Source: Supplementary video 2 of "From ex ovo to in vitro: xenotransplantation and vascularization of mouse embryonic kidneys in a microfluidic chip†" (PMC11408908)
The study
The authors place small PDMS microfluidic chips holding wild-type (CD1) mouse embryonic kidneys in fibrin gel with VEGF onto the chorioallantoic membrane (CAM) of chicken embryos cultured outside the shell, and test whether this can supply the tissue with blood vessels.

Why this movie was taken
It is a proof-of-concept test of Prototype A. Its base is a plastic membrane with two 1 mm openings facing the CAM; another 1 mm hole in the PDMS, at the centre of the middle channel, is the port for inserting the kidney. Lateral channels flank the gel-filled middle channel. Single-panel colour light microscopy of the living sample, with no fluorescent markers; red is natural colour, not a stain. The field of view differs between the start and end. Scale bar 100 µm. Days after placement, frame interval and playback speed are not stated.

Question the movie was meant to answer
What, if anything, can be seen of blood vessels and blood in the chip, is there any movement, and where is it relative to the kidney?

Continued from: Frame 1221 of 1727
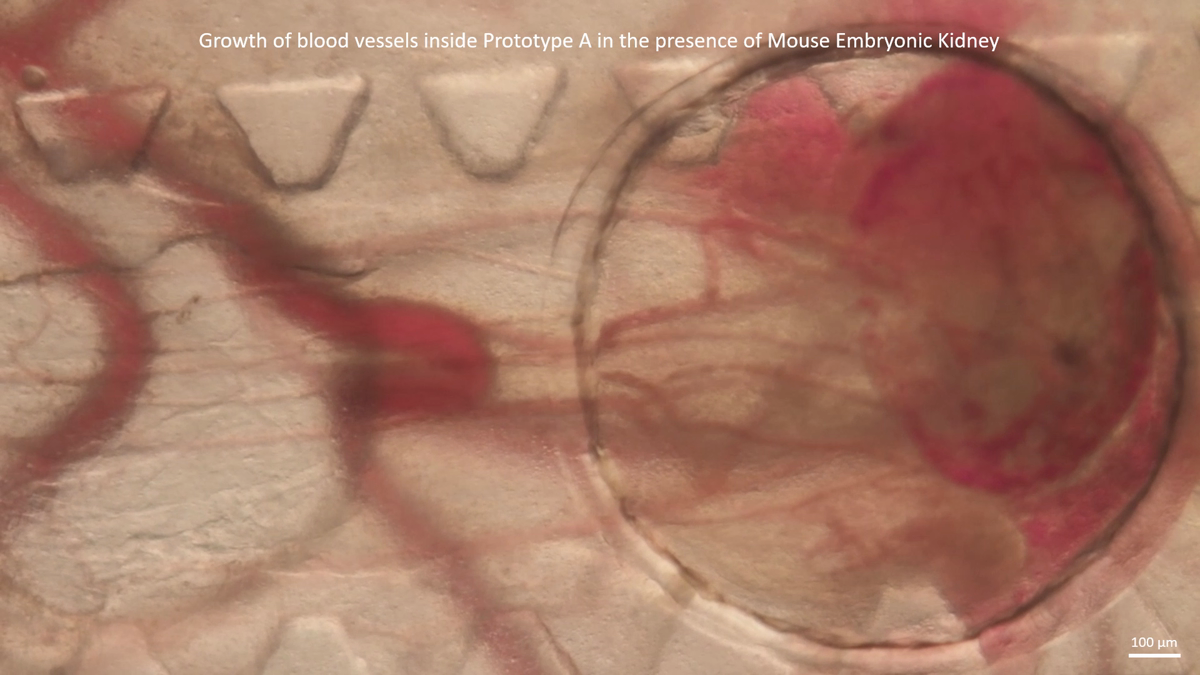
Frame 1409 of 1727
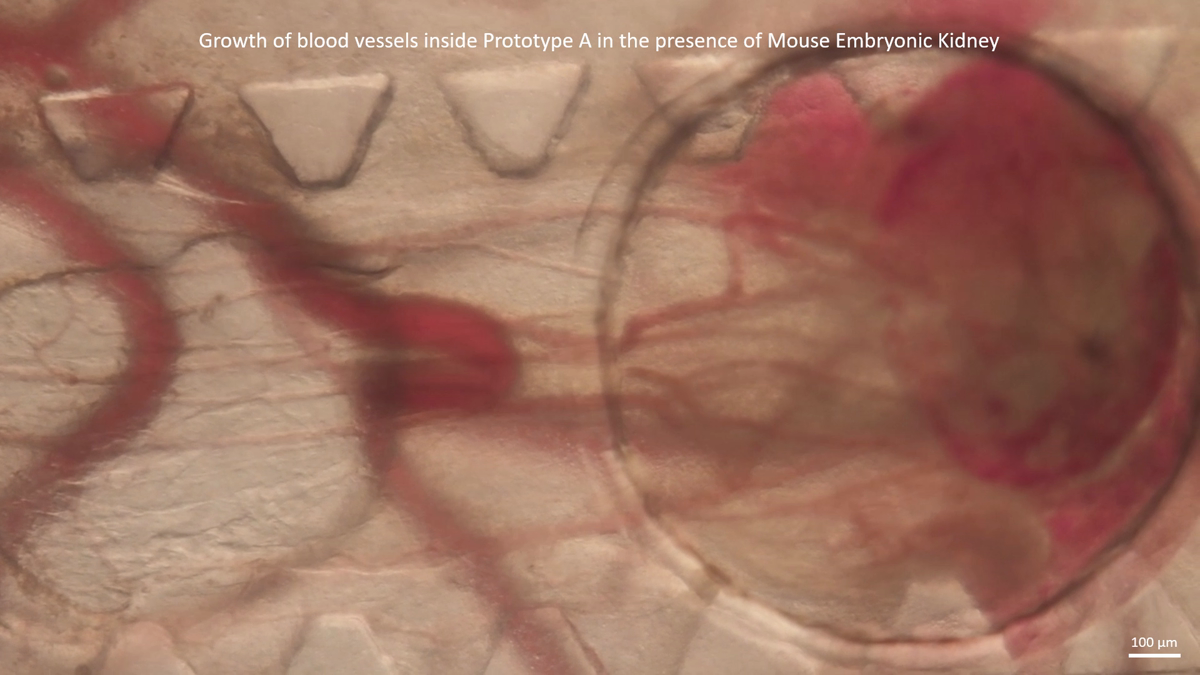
The fine strands between the large CAM vessels and the kidney are carrying blood. While the preparation sways, denser and paler stretches of the erythrocyte column move along many of them; one strand takes blood from the port toward the opening at about 7–8 µm per movie frame, in the same direction as the strands draining the kidney's side inside the port. The lower strand in the port still runs toward the kidney. Inside the bend of the curved band, the delicate lines meeting at a small node flicker too, so they are perfused capillaries, whereas much of the wrinkled pale tissue beside them shows no such signal and is probably membrane folds.

The sharp, nearly parallel strands are therefore real vessels linking the opening and the port, although the exact junctions with the large band cannot be seen, because many strands cross it without clearly joining.

Kidney, port rim, posts and blood-dense body meanwhile sway together along the channel: about 30 µm back, roughly 120 µm forward, then 45 µm back. Repeated reversal fits the embryo, but irregular timing also suits a hand on the dish; the vessels themselves do not measurably pulse.

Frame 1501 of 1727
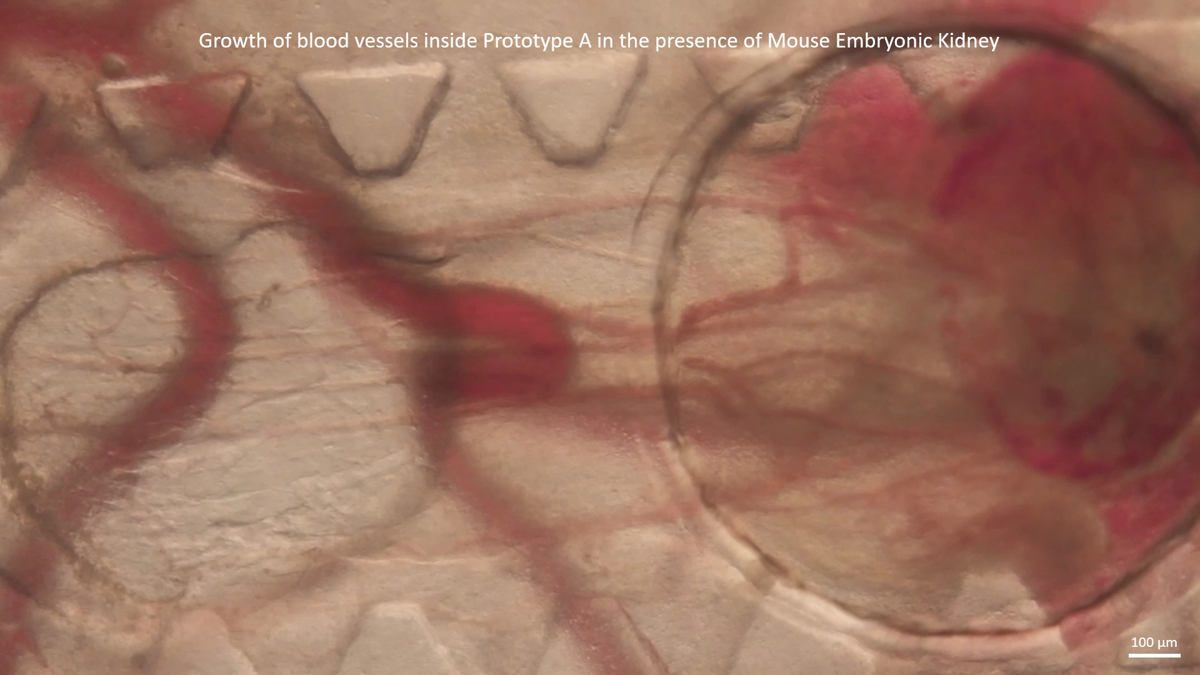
The new information is where the perfused strands sit relative to the chip. Kidney, port rim, posts and blunt blood-dense body glide together about 110 µm along and 20 µm across the channel, which again suits dish repositioning. The apparent holds before and after the main glide are frozen pictures, so the unchanged blood at the end says nothing about whether flow stops.

The glide exposes more of a thin, dark, rounded outline around the pale tissue, roughly 850 µm across. It is probably one of the two base openings, partly obscured, which would make the pale tissue CAM facing the gel, where sprouts could enter. The curved blood-filled band crosses this outline instead of following it, favouring a CAM vessel passing beneath the opening. The authors' recording without a kidney, apparently of the same chip, shows this outline, the curved band and similar parallel strands, so the strands need not be a response to the kidney.

Fine strands span the pale tissue and continue toward the blunt body and port, the likely route between CAM and kidney. No strand can be seen rising from the band itself.

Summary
The chick heart drives blood through the CAM, and that blood reaches the chip. Blood was in place at frame 1: dense along the mouse kidney's margin, in a neighbouring patch, and in a fan beyond the port rim, with branched strands crossing the port. This distribution stayed the same, with no visible growth, filling or draining, but the blood in the strands was moving. In near-still stretches from frame 46 to 1420, several strands carried blood away from the kidney, and a lower one carried it faster toward the kidney. Slow movement also followed a winding line within the kidney's upper outline (frames 46–1156).

Kidney, vessels and chip also moved together. Long glides (frames 549–841 and 1029–1193) suit dish repositioning; smaller reversals (around frames 501, 1029 and 1409) could also come from the embryo. The shifting view revealed large, probably deeper CAM trunks, a probable base opening, and fine perfused strands between it and the port (frames 1221–1420). The picture is frozen for frames 1–22, 1423–1435 and from 1474 to the end at 1727, so stillness there means nothing. The movie surveys an established, flowing network rather than its formation.

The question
Yes, with limits. Blood vessels are visible and perfused beside the kidney: the capillary the authors marked, roughly 280–300 µm from the kidney's edge, flickers with passing blood, and the strand it joins carries blood away from the kidney at about 15–20 µm per movie frame. Other strands drain at about 7–9, and one runs toward the kidney at nearly 30, so an inflow and outflow probably exist; real speeds are unknown because playback rate is not stated. The winding line within the kidney's outline flows at about 3 µm per frame, which supports blood moving inside the kidney, although a vessel on its surface would look the same. Most of the dense marginal blood and the patch show no clear flow and may be stagnant. Whether the kidney's vessel is mouse or chick, and how CAM trunks join the strands, is not shown.

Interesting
1. Fine perfused strands run nearly parallel along the middle channel (frames 1221–1420). The authors' recording without a kidney, apparently of the same chip, has similar strands, so channel shape, gel tension or VEGF probably aligns them rather than the kidney. Confidence is fair; the order of the two recordings is not stated. Image chips that never receive a kidney, staining chick endothelium in depth.

2. Blood borders a post and fans out beyond the rim opposite a gap (frames 1 and 501). It is absent without the kidney, and the patch shows no flow, so it may have leaked when the kidney was inserted; sprouts between posts are the alternative. In that recording a large trunk also runs on past the port, where here a blood-dense body ends bluntly; occlusion or regression is a guess. Inject a fluorescent lectin and large dextran into the chick circulation, and image before and after insertion.

3. Flow follows one winding line in the upper kidney, yet most of the blood around the pale islands at its margin shows none (frames 580–1156). One vessel may have joined the chick circulation while other blood is trapped. Confidence in the movement is high, in its depth low. Section the tissue and stain chick and mouse endothelium, nephron epithelium and erythrocytes, which would also identify the brown mass.

